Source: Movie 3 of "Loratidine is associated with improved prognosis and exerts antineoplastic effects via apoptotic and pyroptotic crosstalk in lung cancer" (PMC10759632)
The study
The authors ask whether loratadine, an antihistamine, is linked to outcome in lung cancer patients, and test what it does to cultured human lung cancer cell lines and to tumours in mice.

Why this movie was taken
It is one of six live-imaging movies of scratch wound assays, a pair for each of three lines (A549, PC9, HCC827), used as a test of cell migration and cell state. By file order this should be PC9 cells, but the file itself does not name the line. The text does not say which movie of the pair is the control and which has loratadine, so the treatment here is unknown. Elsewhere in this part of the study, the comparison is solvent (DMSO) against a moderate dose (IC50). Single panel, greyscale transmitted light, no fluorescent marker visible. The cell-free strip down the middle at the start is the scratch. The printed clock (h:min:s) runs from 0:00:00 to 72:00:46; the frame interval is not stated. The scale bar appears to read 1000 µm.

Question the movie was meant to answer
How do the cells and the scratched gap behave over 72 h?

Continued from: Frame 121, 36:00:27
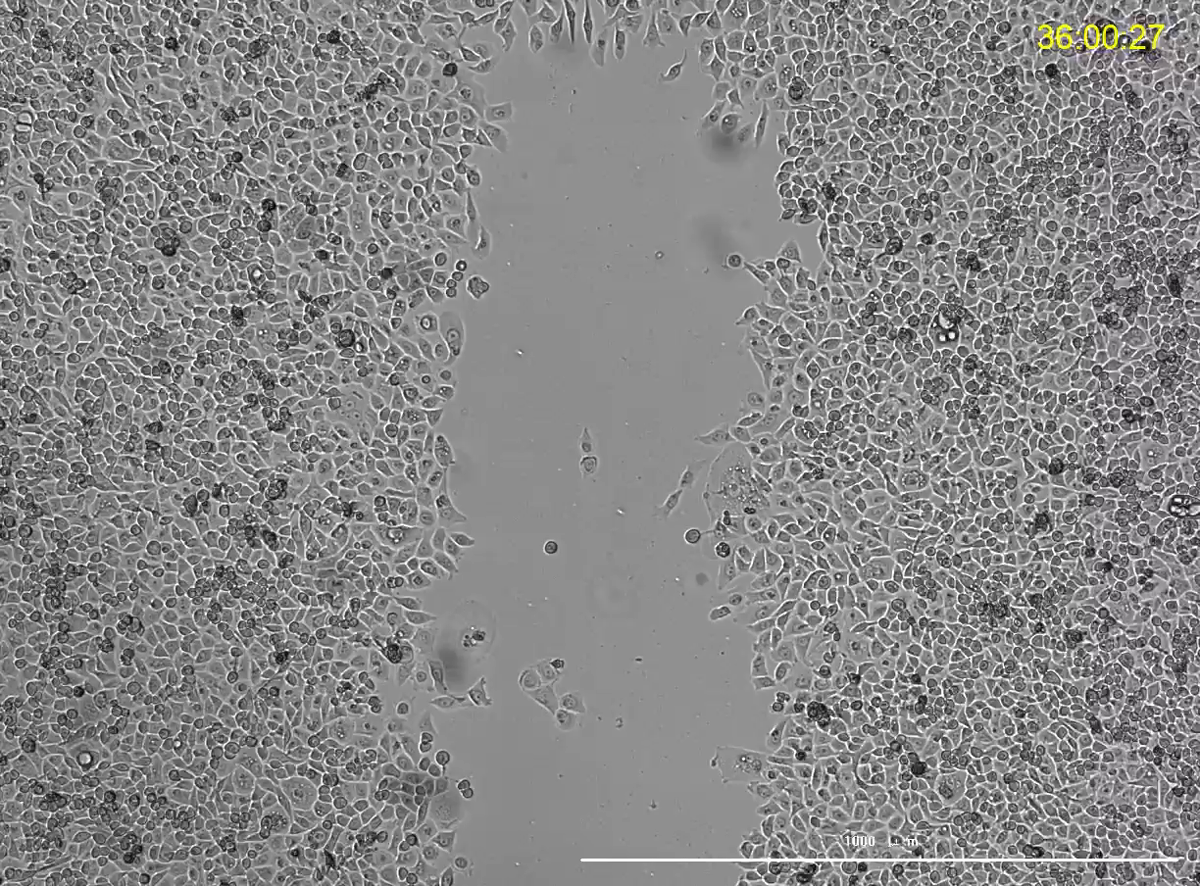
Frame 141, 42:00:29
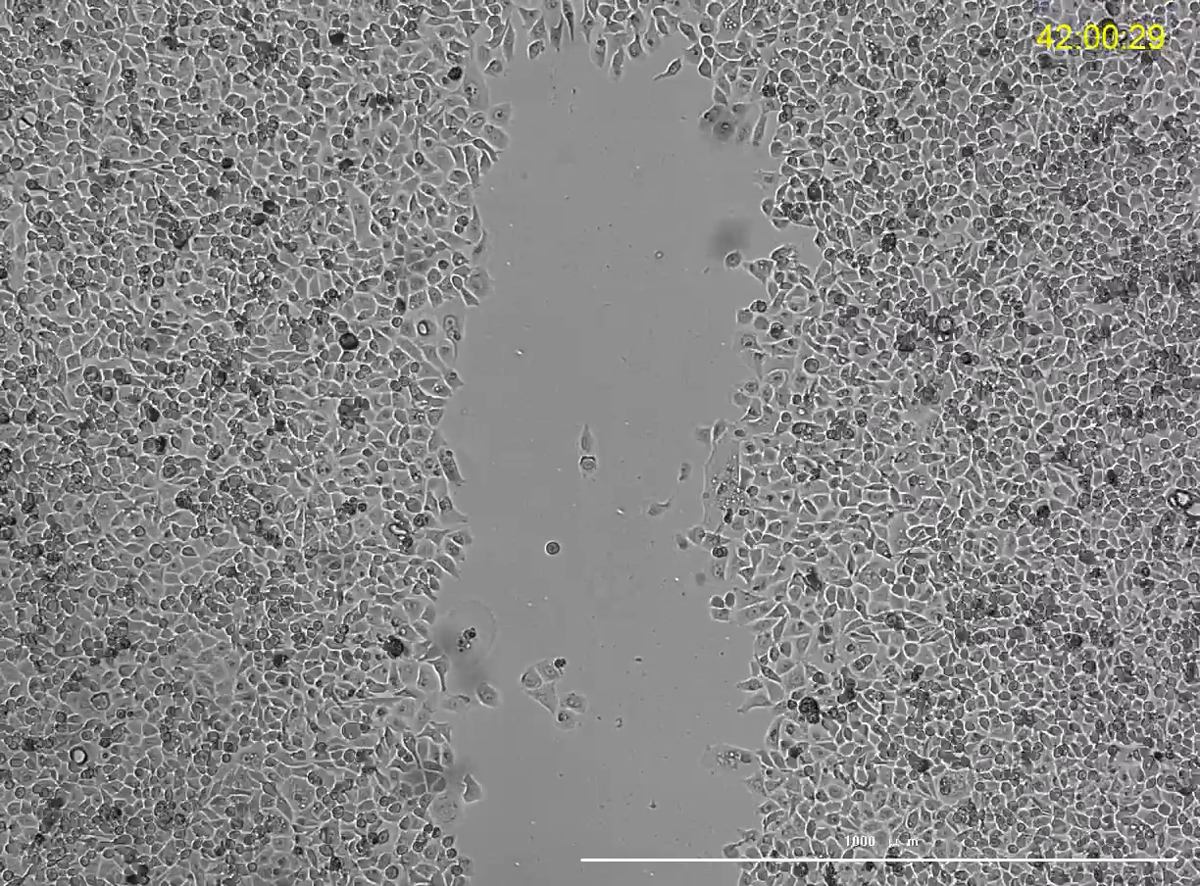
The sheet is now barely closing, with the gap going from about 480 to 465-470 µm (roughly 1 µm/h per margin), although its edge cells are still active and dividing, one on the formerly smooth margin rounding at 41 h and becoming a pair at 42 h. The spindles entering from the end of the strip gain only about 20 µm. Survival, adhesion and cell supply alone therefore do not drive closure; what is lacking is probably sustained, inward-directed crawling.

On the formerly smooth margin, the joined spindles stretch into a long thin pair by 38 h and have separated by 42 h. One lies slightly further into the gap, so these cells can break contact without travelling far. The broad vacuolated cell beside them narrows to about half its width and lengthens along the wound, again changing shape reversibly; neighbours may be compressing it.

On the opposite margin, the leading cell that was a tight pair at 36 h is a single round cell at 37 h, then one spread, pointed cell. A failed cytokinesis that left a binucleate cell is possible, though one daughter lying over the other could look the same. The former star-shaped cell keeps its skirt around a clumped, possibly fragmented core. The mid-gap daughters and small group scarcely move.

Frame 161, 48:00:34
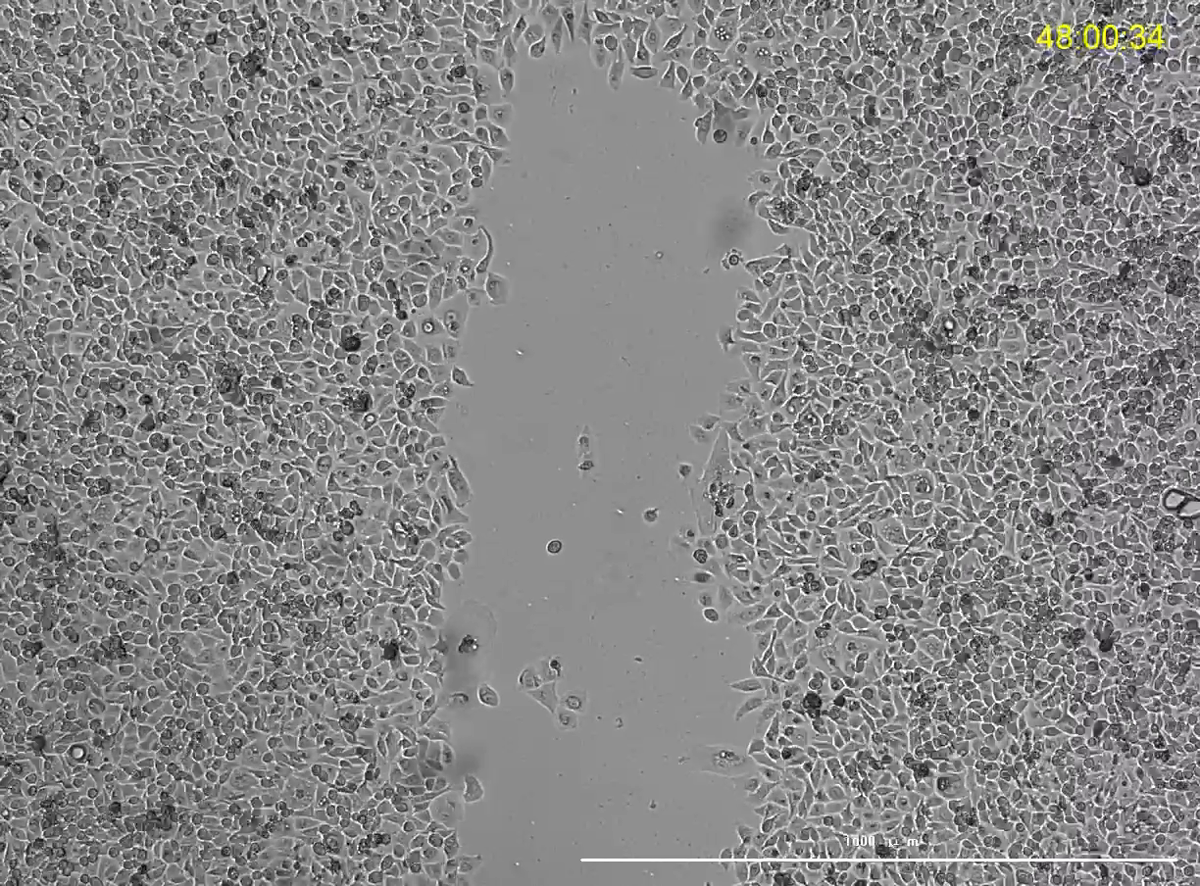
The sheet only creeps, the gap going from about 465 to 450 µm (a little over 1 µm/h per margin), although edge cells keep remodelling. Near one end of the formerly smooth margin, a flat vacuolated cell extends a thin, tapering front about 30-40 µm inward while its body hardly advances. The broad vacuolated cell farther along stays spread but reshapes into a wedge tapering along the wound. The corner where the entering spindles meet this margin fills in slightly. Protrusion therefore continues, but probably lacks sustained follow-through by the cell body and neighbours.

Cells that have lost neighbours are doing less well. The two separated spindles shorten and become compact, one by 43 h and both by 45 h. Re-entry into mitosis is unlikely so soon after their division at about 35 h, so weakened adhesion or early death is likelier. The mid-gap daughters look thinner and more granular, though focus may contribute. The former star-shaped cell's lobed core becomes a tighter clump, which favours death, although its thin skirt is still visible at 48 h. None of this identifies the treatment.

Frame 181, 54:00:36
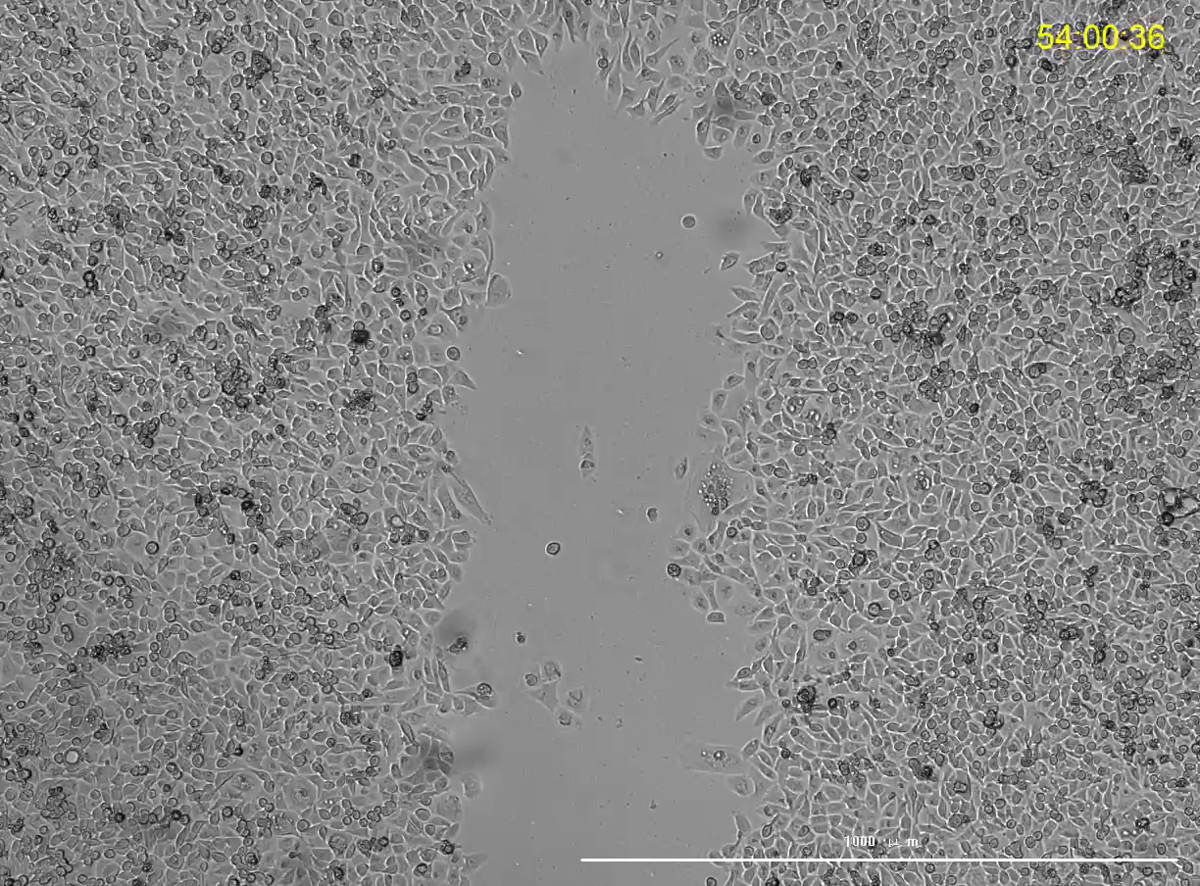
The sheet keeps creeping at about 1 µm/h per margin, the gap now about 440 µm, and what movement there is comes from a few places. Cells entering from the end of the strip fill the corner with the formerly smooth margin, their spindle tips reaching some 40-60 µm farther. On the opposite margin, a cell lying along the edge has swung its tip inward since about 51 h and lengthened. These cells can still polarise, so the slow closure is not a complete loss of motility. The flat vacuolated cell broadens its front, but its body follows only slightly.

One of the two compact former spindles re-spreads, so early death was too pessimistic for it; the other stays round. The former star-shaped cell's skirt fades from about 50 h, and by 54 h only its core is left, 15-20 µm nearer the sheet, supporting death. The small round cell that had sat against the mid-gap group since the start comes loose at about 49-50 h and drifts off unspread, so it was probably never firmly attached. Another round cell appears in the gap by 52 h and stays put, probably settling from above.

Rounded cells over the sheet look more numerous, possibly from crowding, mitosis or death, but shifting focus prevents a count.

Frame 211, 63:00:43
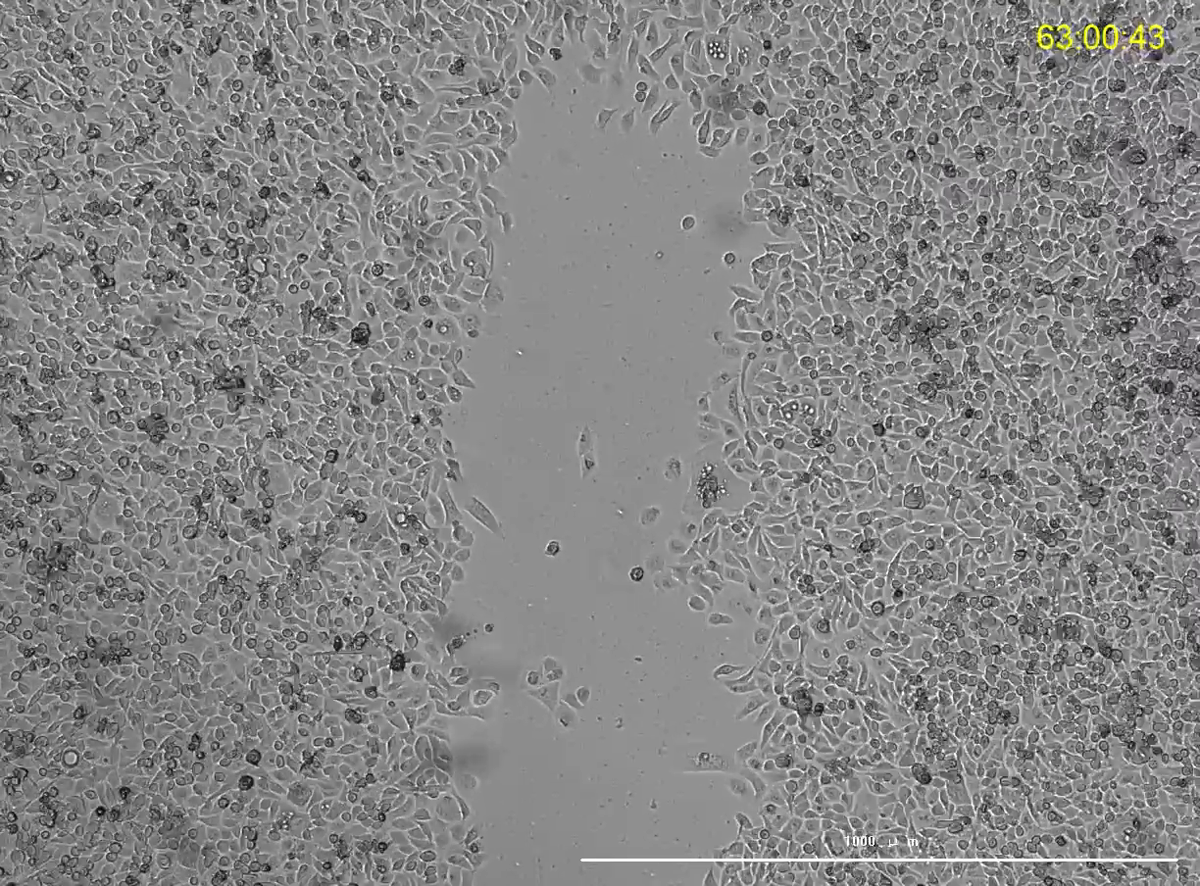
The sheet remains close to stalled, the gap narrowing only from about 440 to 425 µm, while a few cells still advance locally. On the opposite margin, the elongated cell that had swung inward brings its body some 20-30 µm forward and detaches from the edge by 60 h. Cells entering from the end of the strip spread apart and fill their front without pushing its tip much farther. Motility therefore persists, but without collective follow-through.

Proliferation persists as well: in the mid-gap group one cell rounds at 55 h and is a pair at 56 h, and another does the same at 61-62 h. Their daughters spread beside them, so the group grows without travelling.

Several isolated cells recover. The mid-gap daughters stretch out again, and the remaining compact former spindle looks flatter, so early death was too pessimistic for it as well. In contrast, the former star-shaped cell's core breaks into pieces from about 58 h, which makes its death likely. The loose small round cell drifts about 55 µm toward these remains, and small droplets soon line the space between them. The granular round cell shifts about 60 µm back into the gap as flat cells occupy its old place, so it was probably pushed.

Many round cells do sit above the sheet, coming into sharp focus near 55 h; crowding, mitosis or death could explain them.

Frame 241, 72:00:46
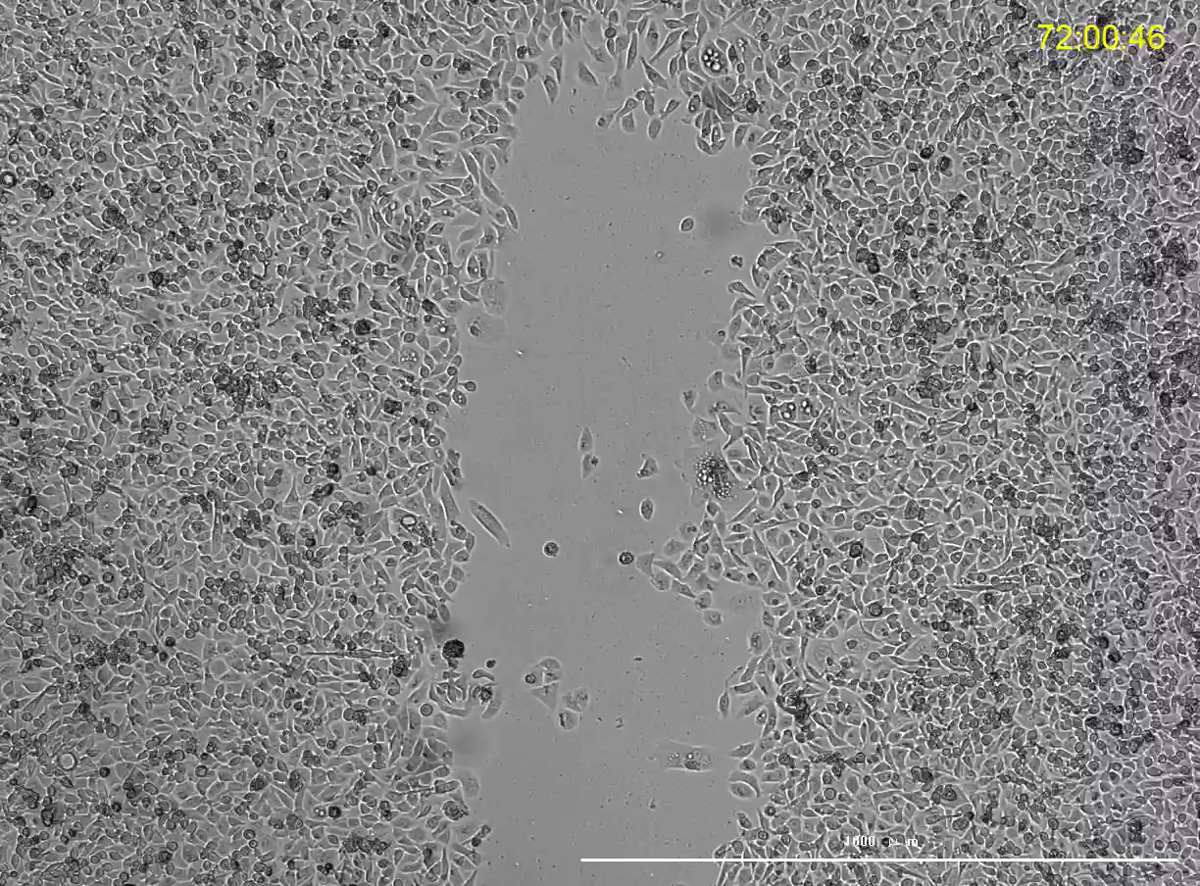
By 72 h the sheet has left the wound open at roughly 405-410 µm, having closed a little under half its starting width, about 80% of that before 36 h. The margins still creep at no more than 1 µm/h, with single cells doing most of the late moving. The flat vacuolated cell with the stalled front has now brought its body forward some 30 µm and left the formerly smooth edge, so follow-through was delayed, not absent. One former spindle moves about 40 µm farther into the gap, while the mid-gap daughters stay put. The broad vacuolated cell has drawn in to a thin skirt around a dense cluster of vacuoles, some of which swell to large size at 66-69 h; it is still attached.

Clumps of round cells over the sheet keep their places for nine hours, too long for ordinary mitosis, so many are probably piled-up, extruded or dying cells. A dark clump that appears by the opposite margin probably settled from suspension.

Probably these cells proliferate and survive well enough to crowd, but lack coordinated inward migration. In the companion movie, which starts from a similar sheet, many cells are round and blebbing by 12-24 h and the culture ends as shrunken clumps and debris. This one is therefore more likely the solvent culture, and crowding, depleted medium or a weakly migratory line would explain its unfinished closure better than loratadine, though the files do not say which is which.

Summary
These adenocarcinoma cells, probably PC9, grow as a loosely cohesive sheet. Closing the scratch requires edge cells to polarise, crawl inward and be followed by neighbours, with division supplying more cells. At 0 h the sheet is patchy and the gap is about 770 µm. By 5 h the cells have largely filled their own bare patches, and until about 22 h each margin advances about 5 µm/h, increasingly through pointed pioneers rather than a coherent front. Advance slows to about 3 µm/h by 31 h and 2-3 µm/h by 36 h, then stays near 1 µm/h or below, leaving about 405-410 µm open at 72 h.

Edge cells never stop remodelling: they spread, round up, divide, re-spread, and occasionally detach and move inward. Divisions are seen at the margins and in mid-gap from 2-3 h to 61-62 h; a few isolated cells die. The sheet becomes crowded and rounded cells pile on top, so cell supply is probably not limiting. Sustained, coordinated inward crawling probably is, although its cause (crowding, depleted medium, the line itself) is not visible.

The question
The movie answers the descriptive question clearly: the gap closes by a little under half in 72 h, with about 80% of that closure before 36 h (compare 0, 17, 31, 48 and 72 h). The cells shift from slow advance of both margins to a slow creep with local, single-cell movement; the vacuolated cell that has left the edge by 72 h shows that motility persists. The mechanism is only partly explained, because the shares of division and crawling cannot be fully separated and actin, junctions and death are unlabelled.

The companion movie helps with treatment. It starts from a similar sheet, but many cells there round and bleb by 12-24 h and it ends as shrunken clumps and debris. By contrast these cells mostly stay attached and keep dividing, so this is more likely the solvent culture; the files do not state it. If so, incomplete closure is what this line does here without drug. The pair then chiefly shows loss of adhesion and survival, and a narrower or wider gap in the companion cannot be read as migration alone.

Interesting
Division without travel: the mid-gap spindle cell divides at 26-27 h and its daughters remain nearby at 72 h; cells of the small mid-gap group divide at 22, 23, 56 and 62 h and the group stays in place. Proliferation and net migration may be uncoupled when neighbours are lacking. The divisions are almost certain; their generality is unknown. Tracking nuclear-labelled cells at low density, with and without a division blocker, would test it.

Large vacuolated cells change shape reversibly, and one stays attached for days. They could be polyploid cells: a leading cell on one margin is a tight pair at 36 h and one cell from 37 h, perhaps a failed cytokinesis. Swollen lysosomes are another possibility. Loratadine is a cationic amphiphilic drug (PMC4972561), a class that accumulates in lysosomes and damages them (PMC9989825), but large vacuolated cells are already visible at 0 h and this is probably the undrugged culture. Survival is fairly sure, the cause a guess. DNA and LAMP1 staining in both treatments would help.

Cells entering from the end of the strip form parallel spindles and advance about 8-9 µm/h at 27-31 h, then slow. Local geometry or a gradient might align them, or they may simply have started later. The alignment is clear, the cause uncertain. Patterned gaps of different curvature, with actin and traction imaging, would test it.

